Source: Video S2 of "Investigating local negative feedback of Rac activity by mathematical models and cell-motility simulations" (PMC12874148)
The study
The authors build mathematical models of the GTPase Rac, solve them along the edge of a simulated moving cell (cellular Potts model, Morpheus software), and compare them with earlier optogenetic experiments on human neutrophil-like HL-60 cells, in which light activates PI3K to make PIP3, which activates Rac.

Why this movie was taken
It sets real cells beside the simplest model, "wave-pinning" (WP: active and inactive Rac only), under basic local stimuli. Left column: experiment, cell outlined in green with a greyscale signal inside (probably a biosensor; which one is not stated). Right column: WP simulation, with the cell edge drawn as a wide band; darker green means more active Rac, and the highest Rac marks the front. Top row: stimulus at the rear of a polarized cell. Bottom row: side stimulation, competing stimuli on two opposite sides. Blue dashed circles mark the light stimulus; dashed axes cross where stimulation started. Scale bars (experiment) 50 µm. Frame interval not stated.

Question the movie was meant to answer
How do polarity and direction of movement respond to local stimulation, and how do the simulated cells compare with the real ones?

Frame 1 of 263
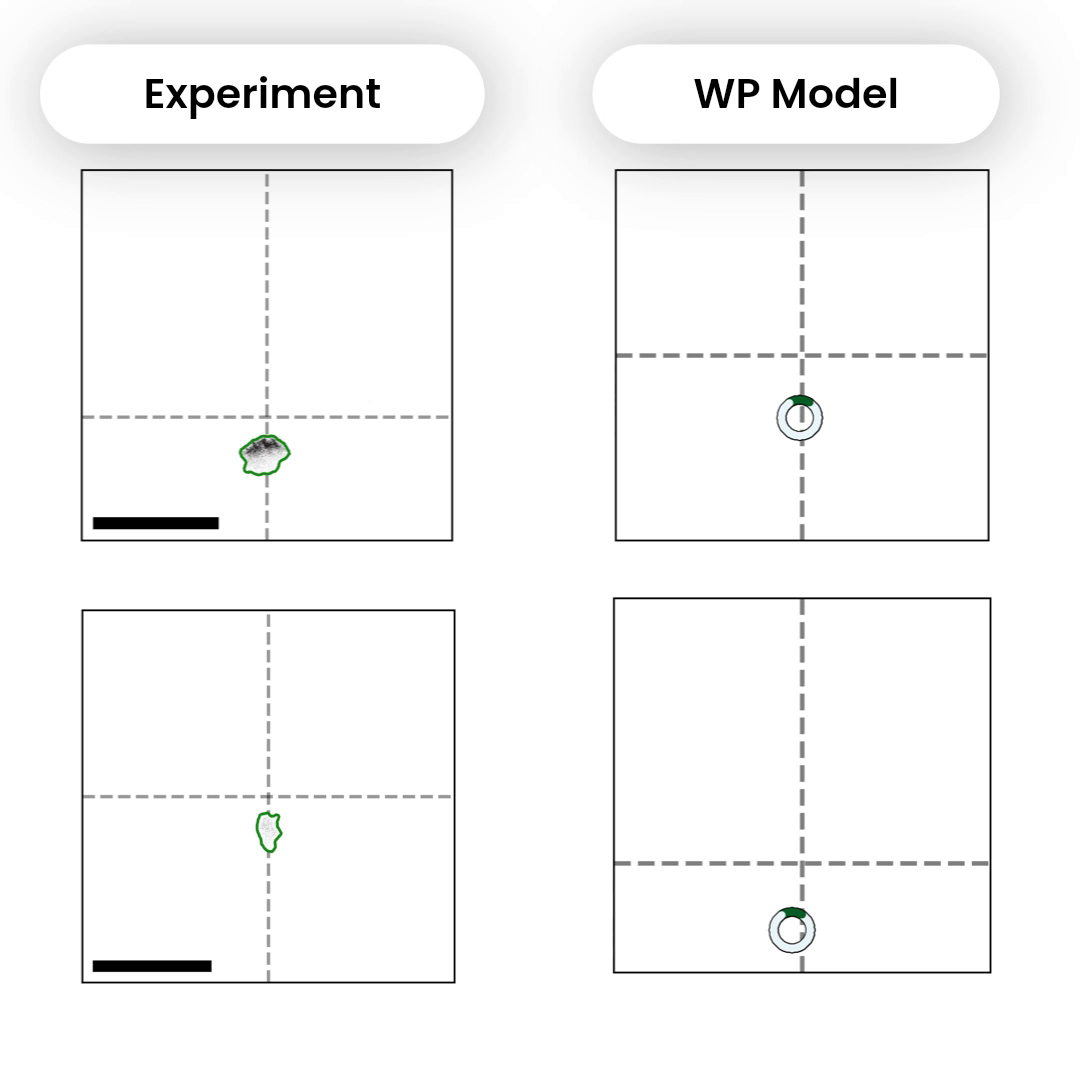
A neutrophil-like HL-60 cell crawls by keeping one front. There, active Rac drives branched actin to push the membrane out, while the rear, in other work, contracts through RhoA and myosin. Light-activated PI3K makes PIP3, which activates Rac locally, so the experiment can ask whether an existing front can be overruled from the rear, or what happens when two opposite sides compete.

The wave-pinning model keeps only a slow-diffusing, membrane-bound active Rac that promotes its own activation and a fast-diffusing inactive pool. Because total Rac is conserved, the active zone spreads until it depletes that pool, then stalls as a stable cap.

No light circle is present yet, so this is the baseline before stimulation. Both simulated cells are already polarized, with a sharp cap of high Rac on a small arc of the edge facing the axis crossing and uniformly low Rac elsewhere. The upper real cell, roughly 20 µm wide, is also polarized: its signal is concentrated in the half facing the crossing, but it is patchy and fades gradually rearward. The lower cell is smaller, with a narrow end pointing away from the crossing, probably its tail; its signal is too faint to locate a front. All four cells lie short of the crossings, where stimulation will start, so they presumably will move toward them.

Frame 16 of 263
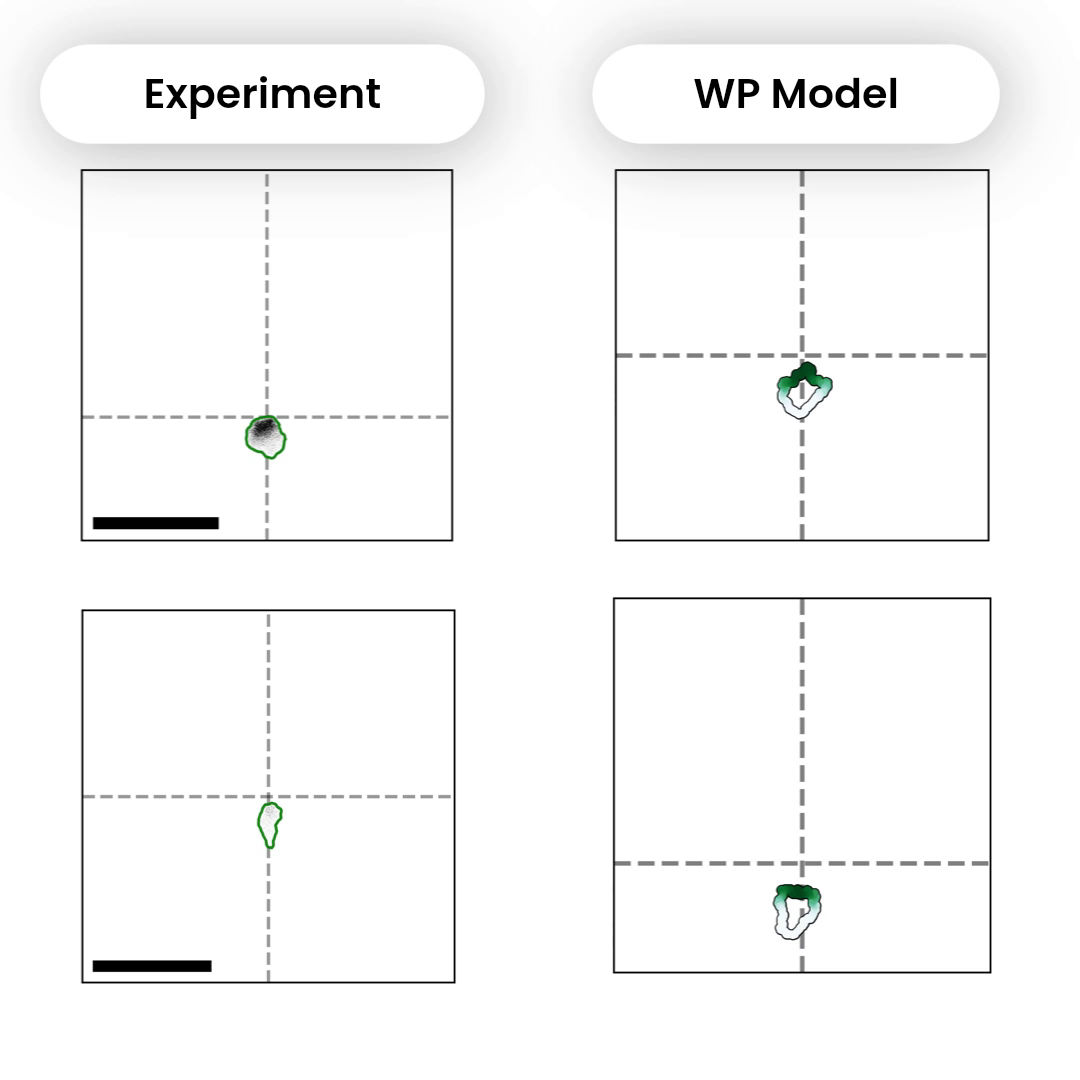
All four cells are migrating before any light arrives, each led by its existing front toward the crossing. In the simulations, the small cap of active Rac has spread over roughly the front third to half of the edge. It is highest at the tip and grades down along the flanks, while the rear stays low. The sharp cap in frame 1 was therefore probably an imposed starting condition, not the settled pattern. Self-activation likely widened it until the inactive pool ran down. Rac-driven protrusion now pushes the front out in lobes and the rear narrows, turning the discs into wedges.

The upper real cell advances about 7 µm and becomes rounder, as its patchy frontal signal gathers into one compact zone behind the leading edge: it concentrates its front while the model broadens its own. The lower cell moves only about 3 µm, but its narrow end trails and tapers further, supporting its identity as the tail.

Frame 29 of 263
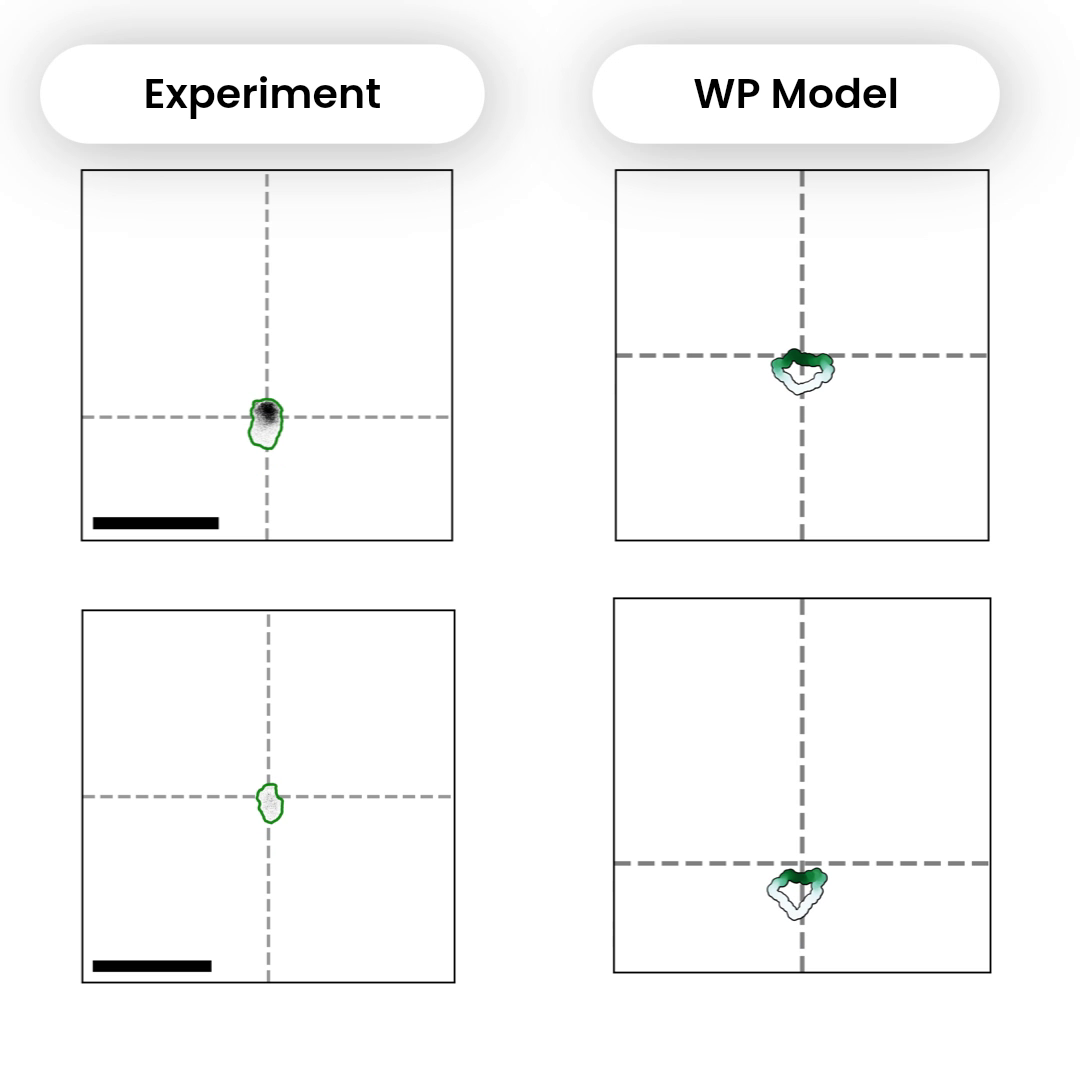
All four cells are still migrating without light, but the real cells coordinate front and rear in ways the simulations only partly share. The lower HL-60 cell moves in two phases: its front advances while the tail lags, stretching the cell, then the tail retracts abruptly and leaves a short, rounded body across the crossing. Delayed adhesion release followed by actomyosin contraction would probably explain this, though neither is visible. The upper cell's front advances about 7 µm and its rear about 4 µm, so it elongates behind a signal that stays compact at the leading edge.

In the simulations, active Rac stays on the forward part of the edge and does not invade the rear, supporting a wave that has stalled as the inactive pool ran down. Protrusion across this broad arc pushes the sides outward while the rear follows, so the upper cell becomes wider than long, almost fan-shaped, and the lower a broader wedge. The upper model front has reached its crossing; the lower is still just short.

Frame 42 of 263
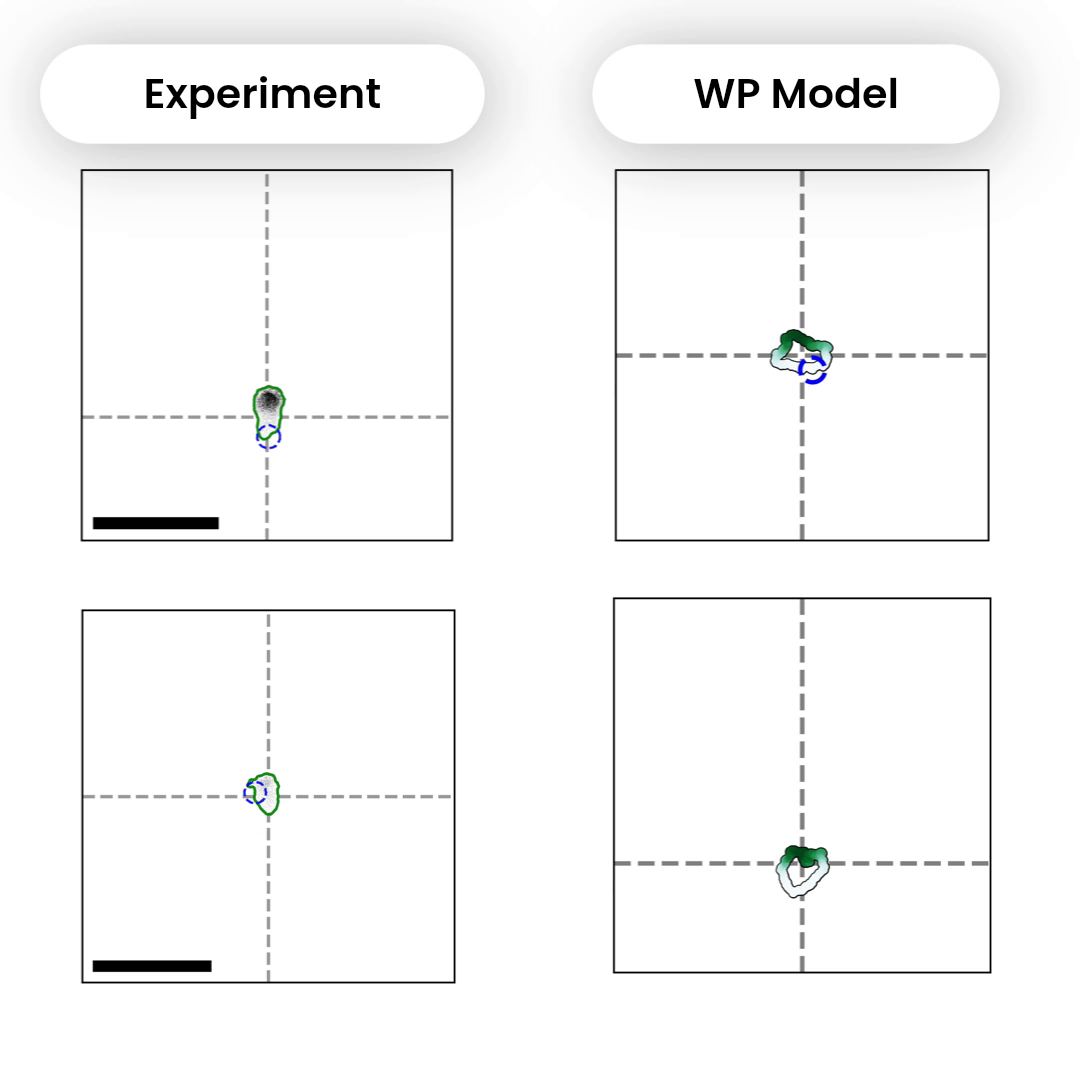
Light now reaches three of the four cells, and in the top row the established fronts withstand rear stimulation so far. The upper HL-60 cell keeps its strongest signal behind the leading edge, advances another 5 µm or so, and draws the illuminated rear into a narrow tail; no second front forms there. Its simulated counterpart also keeps moving, with active Rac still low under the light. In the model, a new front must exceed the self-activation threshold while competing for inactive Rac that the old front has depleted. The real rear may also be resisting through RhoA and myosin, which the model omits.

The side-stimulated HL-60 cell has a small protrusion within its newly visible light spot, possibly early PIP3-driven Rac activity. The cell was already leaning that way before the light appeared, so causation is uncertain, and no opposing stimulus is visible yet. The unstimulated lower model front crosses its axis as its two leading lobes partly merge, while active Rac stays one continuous cap.

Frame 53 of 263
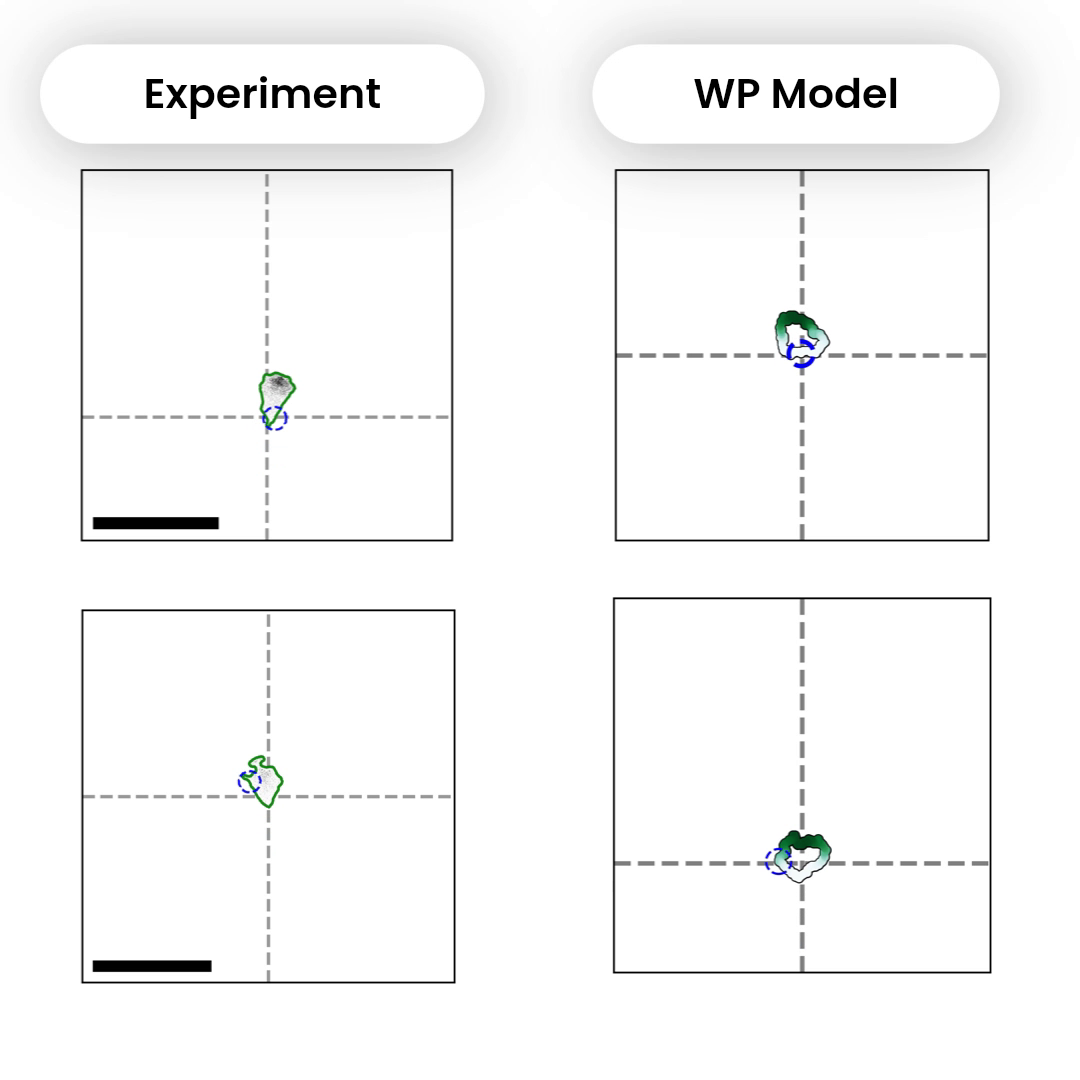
Both cells stimulated at the rear keep their original fronts even though the light follows them, so the resistance is lasting longer than a brief delay. The upper HL-60 cell advances its front and rear by about 5 µm each, broadening ahead and drawing the lit rear to a point. Its frontal signal becomes fainter and patchier, but no second peak appears in the tail. In its simulated counterpart, active Rac stays low at the lit rear while the front advances and veers slightly to one side. The local input is probably still below the threshold for a self-sustaining second cap.

The side-stimulated HL-60 cell sends irregular, curled protrusions forward and toward the light while its tail follows. That strengthens the case for a local PIP3–Rac response, but its signal, though faint, is still stronger toward the old front, so the polarity axis itself has not visibly turned and existing frontal activity could contribute. Its simulated partner, now lit on the same flank, still advances mainly forward: the lit flank joins the existing cap without yet becoming a new front. No opposing stimulus is visible.

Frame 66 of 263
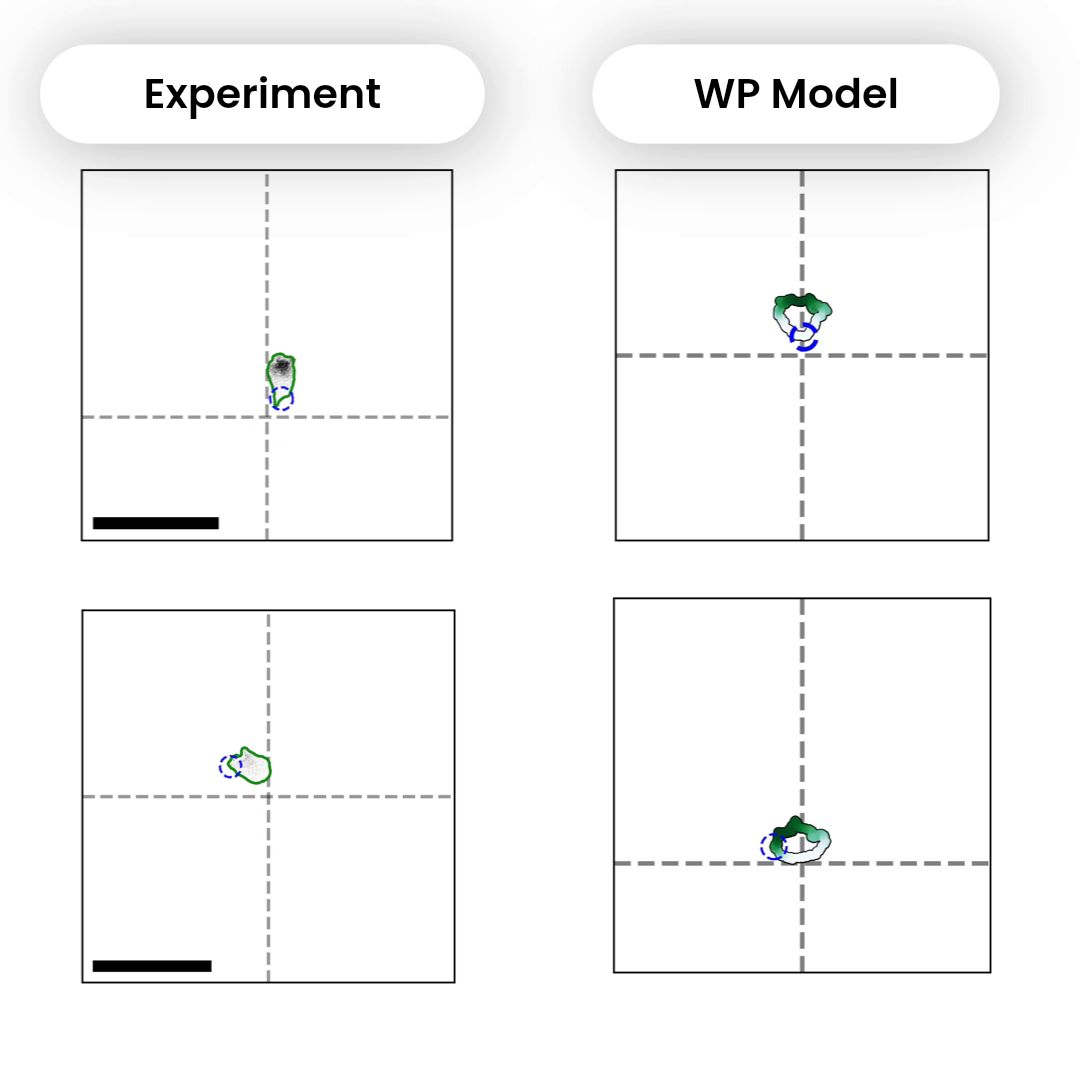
The side-stimulated HL-60 cell now turns toward the light, so a local input beside the existing front redirects polarity where input at the rear has not. It withdraws its old tail, rounds up, then elongates with its leading end in the light. Its faint signal, still pointing forward partway through this turn, has swung about 25° toward the light by its end, while the body already moves about 50° off its old course. This strengthens the case for a PIP3–Rac response, although the signal follows the change in movement here and does not visibly lead it. In its simulated partner, active Rac rises along the lit flank and fades on the opposite one, as expected if the existing cap shifts within a limited Rac supply. Its body still moves mostly forward, so reorientation of its motion lags the real cell's.

Both rear-lit cells keep their fronts. The HL-60 cell advances about 8 µm at both ends and becomes slimmer; its frontal signal regathers into a compact peak, so the earlier fading was not lasting loss of polarity. The model's earlier veer also reverses: active Rac rises again on the lagging shoulder, restoring a nearly symmetric cap, while the lit rear stays low.

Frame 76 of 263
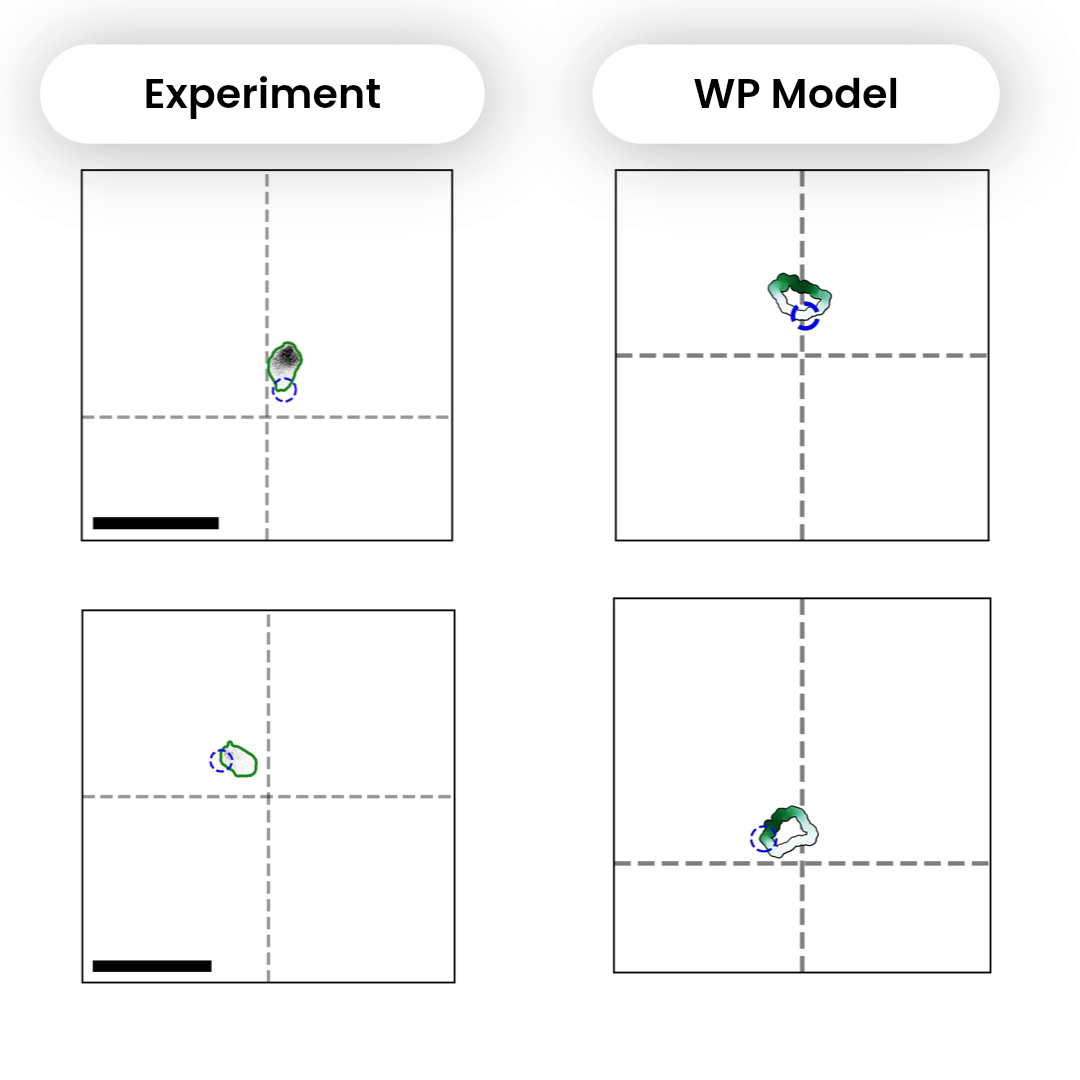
The side-stimulated cells are consolidating their turn. In the model, motion has begun to catch up with chemistry: the whole body now moves diagonally toward the light, where before it went mostly forward. Its highest active Rac occupies the lit flank and the adjoining front, while the opposite flank is nearly depleted and follows. This fits one Rac cap sliding along the edge, with no second cap forming. The HL-60 partner gains only about 3 µm at its lit end while its rear comes in by about 6 µm, so it shortens. Rear retraction, probably contractile, is completing the reorientation. Its faint signal has swung further, now more than halfway from the old front to the lit side, so in the real cell too a single polarity axis appears to rotate.

Rear light still creates no new front. The upper HL-60 cell pulls in its lit tail faster than it advances, becoming shorter and broader around a compact frontal signal. In its simulated counterpart, a notch in the leading edge fills, then one shoulder pulls ahead and tilts the front. The symmetry regained earlier was therefore temporary, probably reflecting stochastic edge movement around a persistent cap, since the lit rear stays low in Rac.

